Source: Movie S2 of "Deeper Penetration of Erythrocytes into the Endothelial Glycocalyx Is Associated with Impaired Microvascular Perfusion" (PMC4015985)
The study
The authors image the microvessels under the tongue of 915 middle-aged participants in the Netherlands Epidemiology of Obesity study. Software measures the perfused boundary region (PBR), an estimate of how far red blood cells move outward into the glycocalyx, the gel-like layer lining the vessel wall, along with measures of perfusion.

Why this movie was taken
It is one recording session from a participant chosen as an example of low PBR (1.84 µm); a companion clip shows a participant with high PBR. Imaging is sidestream darkfield with green light (540 nm) and no added label: haemoglobin in red blood cells appears dark, so dark lines are the blood-filled lumen, not the vessel wall, and a vessel without red cells is not seen. Single greyscale panel; 40 frames at a stated 23 frames per second, about 1.7 s. Stated field about 950 × 700 µm for 720 × 576 pixels; this file is 744 × 562, so the exact scale is unsure. No clock or scale bar is visible.

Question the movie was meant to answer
In this participant, how are red blood cells distributed in the sublingual microvessels, and how do they move through them?

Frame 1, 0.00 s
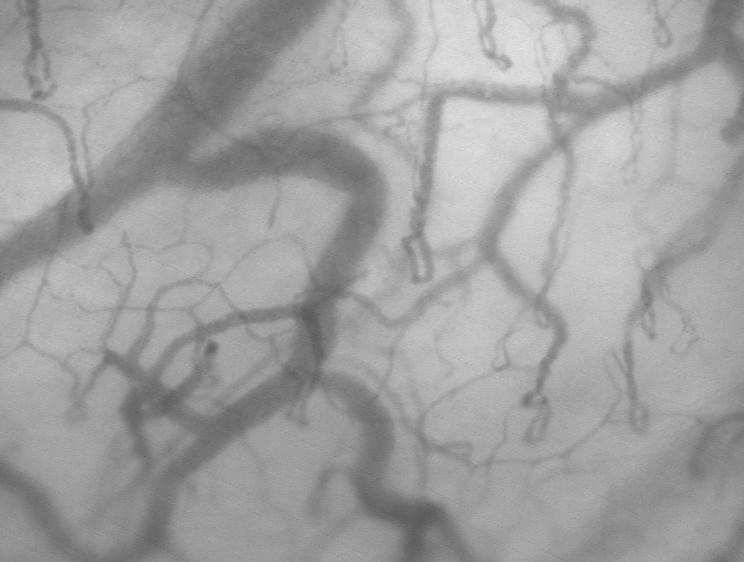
The sublingual mucosa is fed by arterioles that branch into capillaries, where red cells deform and pass nearly single file to deliver oxygen before venules collect them. Haemoglobin absorption maps only the red-cell column. Between that column and the endothelium lie plasma and the glycocalyx, a gel of proteoglycans, glycosaminoglycans and adsorbed plasma proteins, which is itself invisible here. In other work an intact glycocalyx keeps red cells off the wall, while a degraded one lets them stray outward. PBR estimates that outward excursion from how the column's width varies, so the recording probes where red cells sit and how they move.

At this instant red cells occupy vessels of every calibre. They fill a broad trunk, roughly 60 to 80 µm across if the stated field holds, which is probably a venule because curved branches join it like tributaries, although flow direction is needed to confirm that. Fine capillaries form a mesh beside it, and hairpin loops rise toward the surface, probably into mucosal papillae. Most columns look continuous, implying well-filled lumens, whereas some loops and thin capillaries look grainy or uneven, consistent with individual cells and plasma gaps. One still cannot show flow, and PBR cannot be judged by eye.

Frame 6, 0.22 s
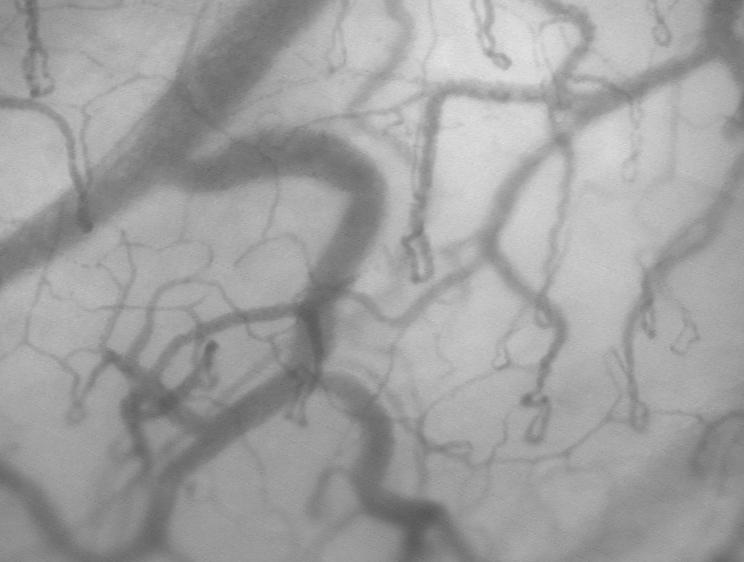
Red cells are travelling through the capillary bed in trains separated by plasma, and one boundary between trains can be followed. In the thin capillary that emerges beside the large curved vessel, the red-cell column first stops short. Its leading end then advances to meet the arching capillary below and turns along it toward the mesh. Ahead of it the tail of the previous train withdraws toward and through the mesh junction, so the stretch before the junction, filled at the start, becomes a plasma gap about 50 µm long. The capillary itself was probably there throughout; plasma alone is invisible. The front covers roughly 70 µm, or about 0.3 mm/s if the stated field holds. Such gaps probably arise from uneven sharing of red cells at upstream branch points.

Red cells in the vessel joining the long hairpin to the larger branched vessel drift away from the loop, as dark clumps sliding at about 0.15 mm/s. That direction makes it the loop's draining venule. A short gap also crosses one limb of the right-hand hairpin within about 0.1 s.

The largest vessels stay filled with no obvious change in column width, and the trunk's cells are too densely packed to follow.

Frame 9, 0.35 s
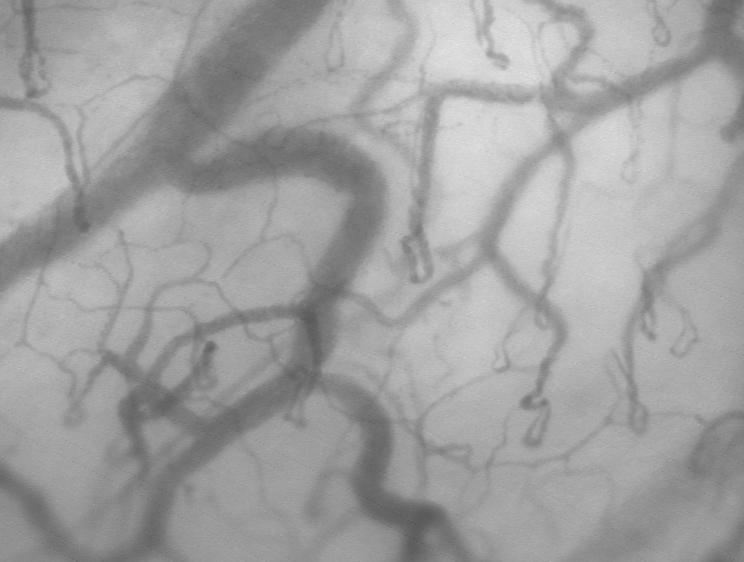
The plasma gap followed earlier passes through the mesh junction and empties the short capillary link beyond it. That link was filled with red cells at 0.22 s; the tail of the old train then runs down it toward the next mesh capillary, and by 0.35 s most of the link has vanished. A bare stretch whose two ends both move downstream is travelling plasma, not a blocked or missing vessel. Behind the gap, the new train descends the arch and by 0.35 s stands within about a cell length or two of the junction. It covers roughly 20 µm, or about 0.2 mm/s if the stated field holds, so it may be slowing, given the error in locating the front. The cells behind it form a nearly continuous file.

In the neighbouring loop, red cells already reached the mesh but the last stretch had thinned at about 0.22 s. A denser front darkens it again by about 0.30 s. The two feeders therefore supply the same mesh with uneven streams, probably because branch points upstream share cells unevenly.

The large vessels remain filled with no obvious width change.

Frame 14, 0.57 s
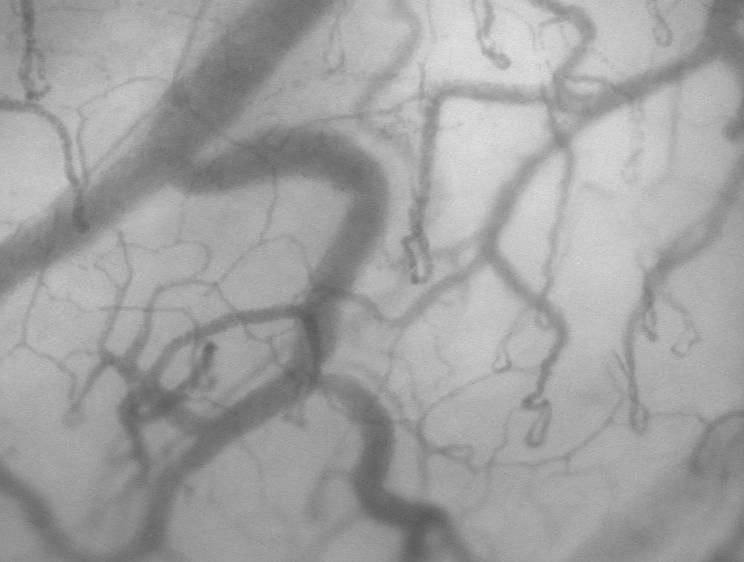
The new train reaches the mesh junction at about 0.4 s and, after a delay, starts down the link beyond it. For most of this interval the link holds only plasma, and the junction itself darkens as cells arrive. By 0.57 s a short stub of red cells has emerged into the link. The front averages about 0.15 mm/s across the junction, roughly half its pace in the arch. Several mesh capillaries meet at this point, so the arriving flow probably divides or competes with theirs, although a wider passage at the junction would slow it too. Both feeders still reach the mesh behind the front, so supply continues.

The thin capillary running down beside the wider vessel of the long hairpin loses its red cells by 0.57 s, while the wider vessel next to it stays dark. A plasma gap is more likely than focus, which should affect both neighbours. Other hairpins remain grainy and uneven, probably from single cells and short plasma gaps.

The larger vessels hold a steady red-cell column, with no visible arteriolar constriction in this short interval.

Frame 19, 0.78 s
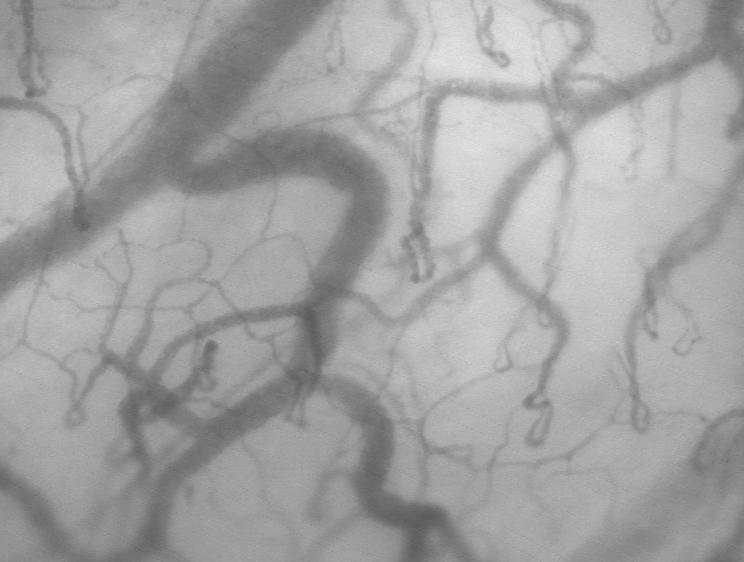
Red cells refill two capillaries behind passing plasma gaps. In the mesh, the new train runs down the link beyond the junction: its stub lengthens steadily at about 0.15 mm/s and joins the next mesh capillary by 0.78 s. The middle of that link had carried no visible cells for roughly 0.3 s, yet the capillary refilled along the same course, so its lumen stayed open.

The second refilling is at the long hairpin. The thin capillary beside its wider vessel is empty at first, then a column of red cells descends along it toward the loop and by 0.78 s reaches the point where the two vessels cross. Its cells move toward the loop, while those in the wider vessel move away from it, so they are the feeding and draining limbs expected of a papillary loop. The change is not simply focus or a newly opened vessel, because the capillary was faintly visible earlier and its neighbour stays sharp throughout. The pale strip between the limbs is too easily explained by tissue or plasma to be read as glycocalyx.

The mesh feeders show no clear renewed gap, and the large vessels stay filled.

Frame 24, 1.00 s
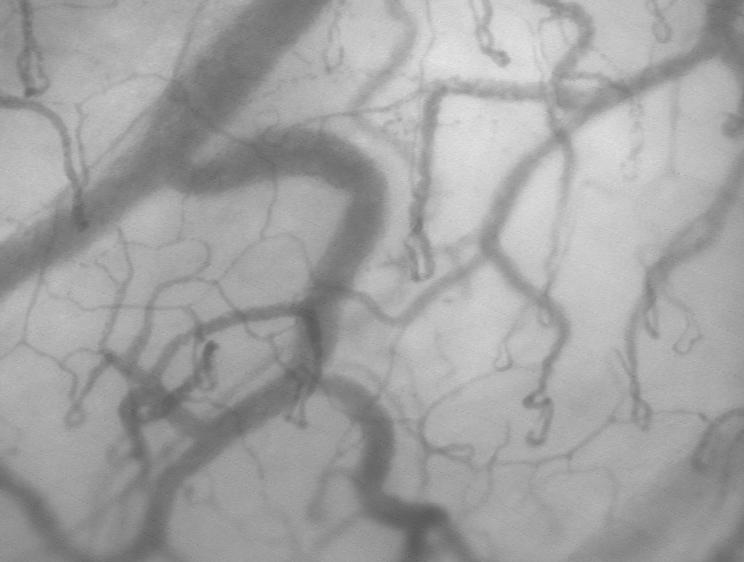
Short plasma gaps now enter two papillary hairpins, even though the larger vessels draining the bed remain full. In the hairpin at the end of the branched vessel on the right, red cells outline both sides of the lower loop until 0.96 s; at 1.00 s one limb has a break about 15 µm long while the bend and the opposite limb stay dark. So sudden a break suggests fast-moving plasma rather than constriction, and a focus change should blur neighbouring limbs together. From this moment alone its direction is unknown.

In the long hairpin, a pale gap appears at the top of the limb supplied by the thin feeding capillary at about 0.96 to 1.00 s. It is probably the plasma that came down that capillary earlier, although the overlapping vessel hides part of the route.

In the mesh, the link beyond the junction has thinned again since its front passed, and the second feeder also pales near the mesh. Both feeders still reach it, so delivery continues but at changing cell density. The branched vessel carries texture away from the hairpins at roughly 0.3 to 0.45 mm/s, supporting its reading as a collecting venule. The trunk's flow is still unresolved.

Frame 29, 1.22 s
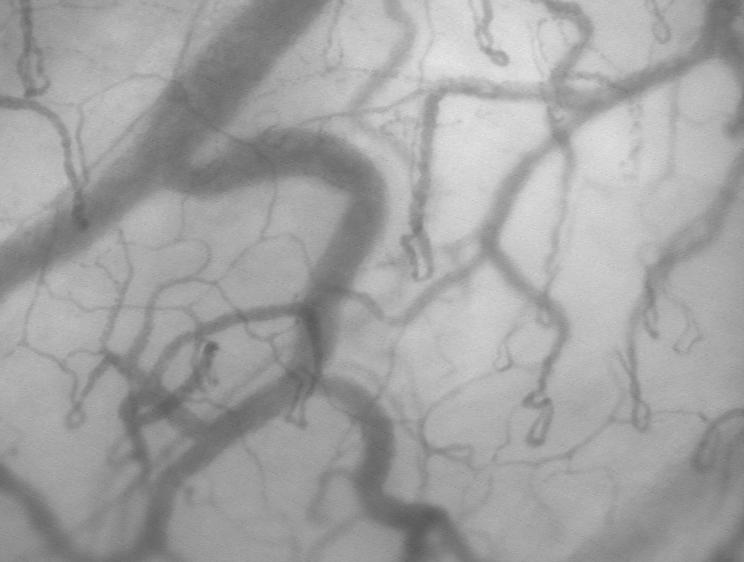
The plasma gap sweeps right round the papillary hairpin at the end of the branched vessel, giving both direction and speed. From the first limb at 1.00 s it passes the bend at about 1.05 s, then climbs the opposite, darker limb by 1.09 to 1.13 s, with red cells closing in behind it. It travels at roughly 0.5 mm/s if the stated field holds, and each stretch is empty for only about 0.04 s. The darker limb is therefore the draining one, and a lasting plug or loss of perfusion is excluded here.

The long hairpin carries its gap more slowly. The pale stretch runs down the feeding limb and reaches the tip at about 1.2 s, at roughly 0.25 mm/s, with dark cells following. Neighbouring loops in the same mucosa thus run at different speeds, probably because their lengths, resistances and driving pressures differ.

In the mesh, the link beyond the junction stays faint and the second feeder remains thinner near its end, so fewer cells are passing there. The loop among the mesh vessels becomes patchier, probably from uneven cell traffic, although focus could contribute. The large vessels remain filled without obvious width change.

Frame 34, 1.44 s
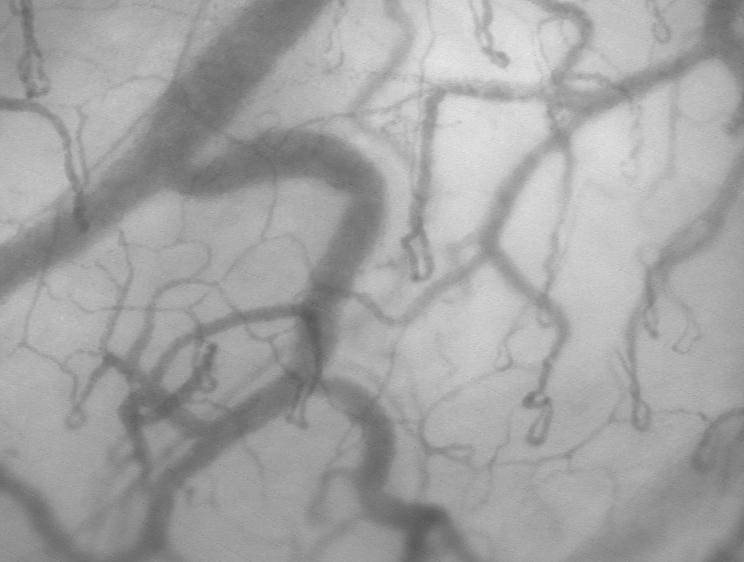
Red cells and plasma leave the long hairpin unevenly, and the same patchiness persists one step downstream. The plasma gap in the loop rounds the tip after 1.22 s, breaks the draining limb and has almost reached its top by 1.44 s, keeping close to the pace it had on the way down. The loop is therefore traversed from its feeding to its draining limb in about half a second.

In the wider vessel joining this hairpin to the branched vessel, about 15 to 20 µm wide if the stated field holds, pale breaks lie between dark groups of cells in the horizontal stretch. One break moves about 30 µm toward the branched vessel between 1.26 and 1.44 s, roughly 0.15 mm/s. It is a moving plasma-rich pocket, too far downstream to be the gap still in the loop, so it left earlier or formed as the cells bunched. With flow away from the loop, this is a draining venule whose input has not yet mixed into an even column.

In the mesh, red cells darken the link beyond the junction again at about 1.35 s. The large vessels stay filled without clear width change.

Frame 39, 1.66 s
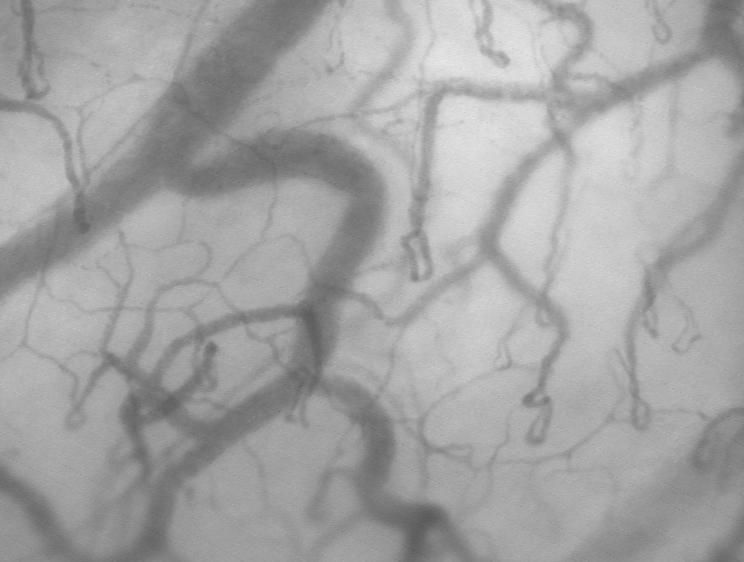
The plasma-rich pocket in the vessel draining the long hairpin keeps moving downstream rather than disappearing. Between 1.44 and 1.66 s the pale break advances about 35 µm along the horizontal stretch, still at roughly 0.15 mm/s, and becomes fainter as it nears the branched vessel. Red cells upstream close into a more even column behind it. The fading fits some mixing between plasma and neighbouring cells, though the brighter overlap near the junction may also hide it.

In the hairpin, the other gap leaves the top of the draining limb by about 1.5 s and both limbs are again outlined. The second mesh feeder, which had been thinner, darkens near the mesh, and the link beyond the junction stays filled more heavily than around 1.2 s. Cell delivery therefore fluctuates over a few tenths of a second without any capillary closing.

The large vessels stay filled without clear width change, but this clip cannot test for vasomotion: in hamster muscle, arteriolar cycles last roughly 5 to 20 s (PMC6345695). The bed is well filled, with intermittent capillary traffic; this fits low PBR but cannot demonstrate it by eye. The trunk's flow direction stays unresolved.

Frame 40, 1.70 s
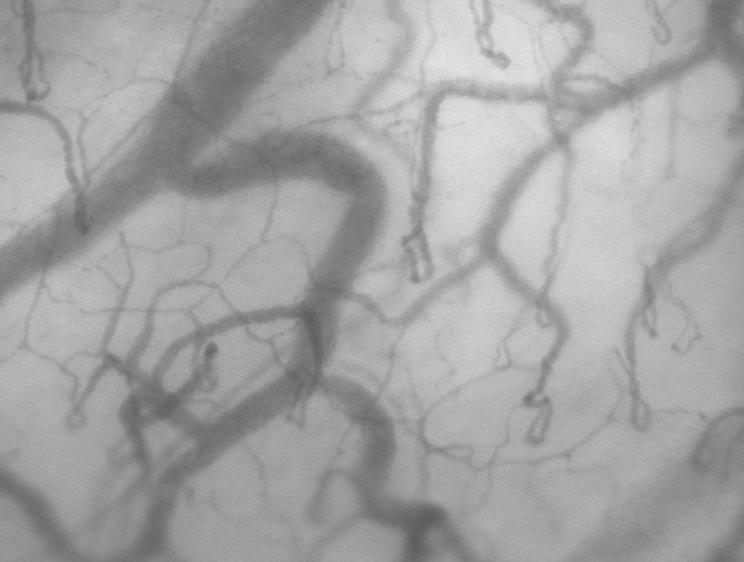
Red cells still fill the bed at the end of the clip, and no clear new event can be established in this single-frame step. At the capillary speeds measured here, 0.15 to 0.5 mm/s, a cell moves only about 7 to 20 µm in 0.04 s, between one and three of its own lengths, so only fine grain and short gaps should change. The faint pale break in the horizontal stretch of the vessel draining the long hairpin is still present, a little nearer the branched vessel, as expected of a plasma pocket carried by the stream. The long hairpin's feeding limb looks patchier, perhaps from another short gap entering, but one frame cannot separate that from noise or focus.

The large vessels stay filled without clear width change, and the trunk's direction remains unresolved.

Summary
The sublingual mucosa is supplied through arterioles, capillaries and venules, where red cells exchange oxygen and plasma fills the spaces between them. Because only haemoglobin is visible, an empty stretch can still be a plasma-filled capillary. Red cells fill the large vessels throughout, while plasma gaps travel through the finest ones. At 0.00 s one feeder of a capillary mesh stopped short. Its front advanced at about 0.3 mm/s if the stated field holds, reached the mesh junction at about 0.4 s, slowed to about 0.15 mm/s, and refilled the link beyond by 0.78 s after the preceding gap had emptied it. A plasma gap passed down the thin capillary feeding the long hairpin before about 0.74 s; a gap, probably the same one, entered the loop near 0.96 s, rounded its tip near 1.2 s and left by about 1.5 s. A shorter gap swept round another hairpin between 1.00 and 1.13 s at about 0.5 mm/s. Pale pockets drifted from the long hairpin toward the branched vessel at about 0.15 mm/s, which identifies draining venules. The large vessels showed no clear width change, and the trunk's flow direction was not resolved.

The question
The movie answers this well for the small vessels. Red cells form broad, continuous columns in large vessels and thin, sometimes broken files in capillaries and loops. They advance in trains separated by plasma, at roughly 0.15 to 0.5 mm/s, down a feeding limb, round the hairpin and up the draining limb. The branched collecting vessel moves away from the hairpins at roughly 0.3 to 0.45 mm/s, and one large lower vessel moves toward the curved vessel at about 0.85 mm/s, measured from faint texture only. The trunk's packed cells hide their motion. The well-filled bed is compatible with low PBR, and the companion high-PBR clip shows sparser, more beaded columns, but one site from each of two people cannot link this to PBR or glycocalyx condition.

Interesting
1. The mesh train slows by about half as it crosses the junction and enters the link (0.35 to 0.78 s). Flow may divide among the capillaries meeting there, or the passage may be wider. I am confident of the slowing and unsure of the cause. Faster recordings that measure speed and cell spacing in every branch could test whether flow is conserved.

2. A gap empties each stretch of the right-hand hairpin for only about 0.04 s. The software takes column widths at each marker over all recording frames (PMC6417651), so such gaps could alter measured width without any change in the glycocalyx, unless unfilled frames are excluded. The gap is clear; its influence on PBR is a guess. Frame-by-frame widths could be compared with local red-cell filling, alongside an independent glycocalyx measure.

3. The venule draining the long hairpin keeps pale breaks that travel with the flow (1.26 to 1.70 s). Capillary output may remain unmixed there, or red cells may be aggregating. Movement and direction are clear; the cause is not. Longer high-speed imaging could match each pocket with a gap leaving the loop, and blood aggregation tests could help separate the explanations.

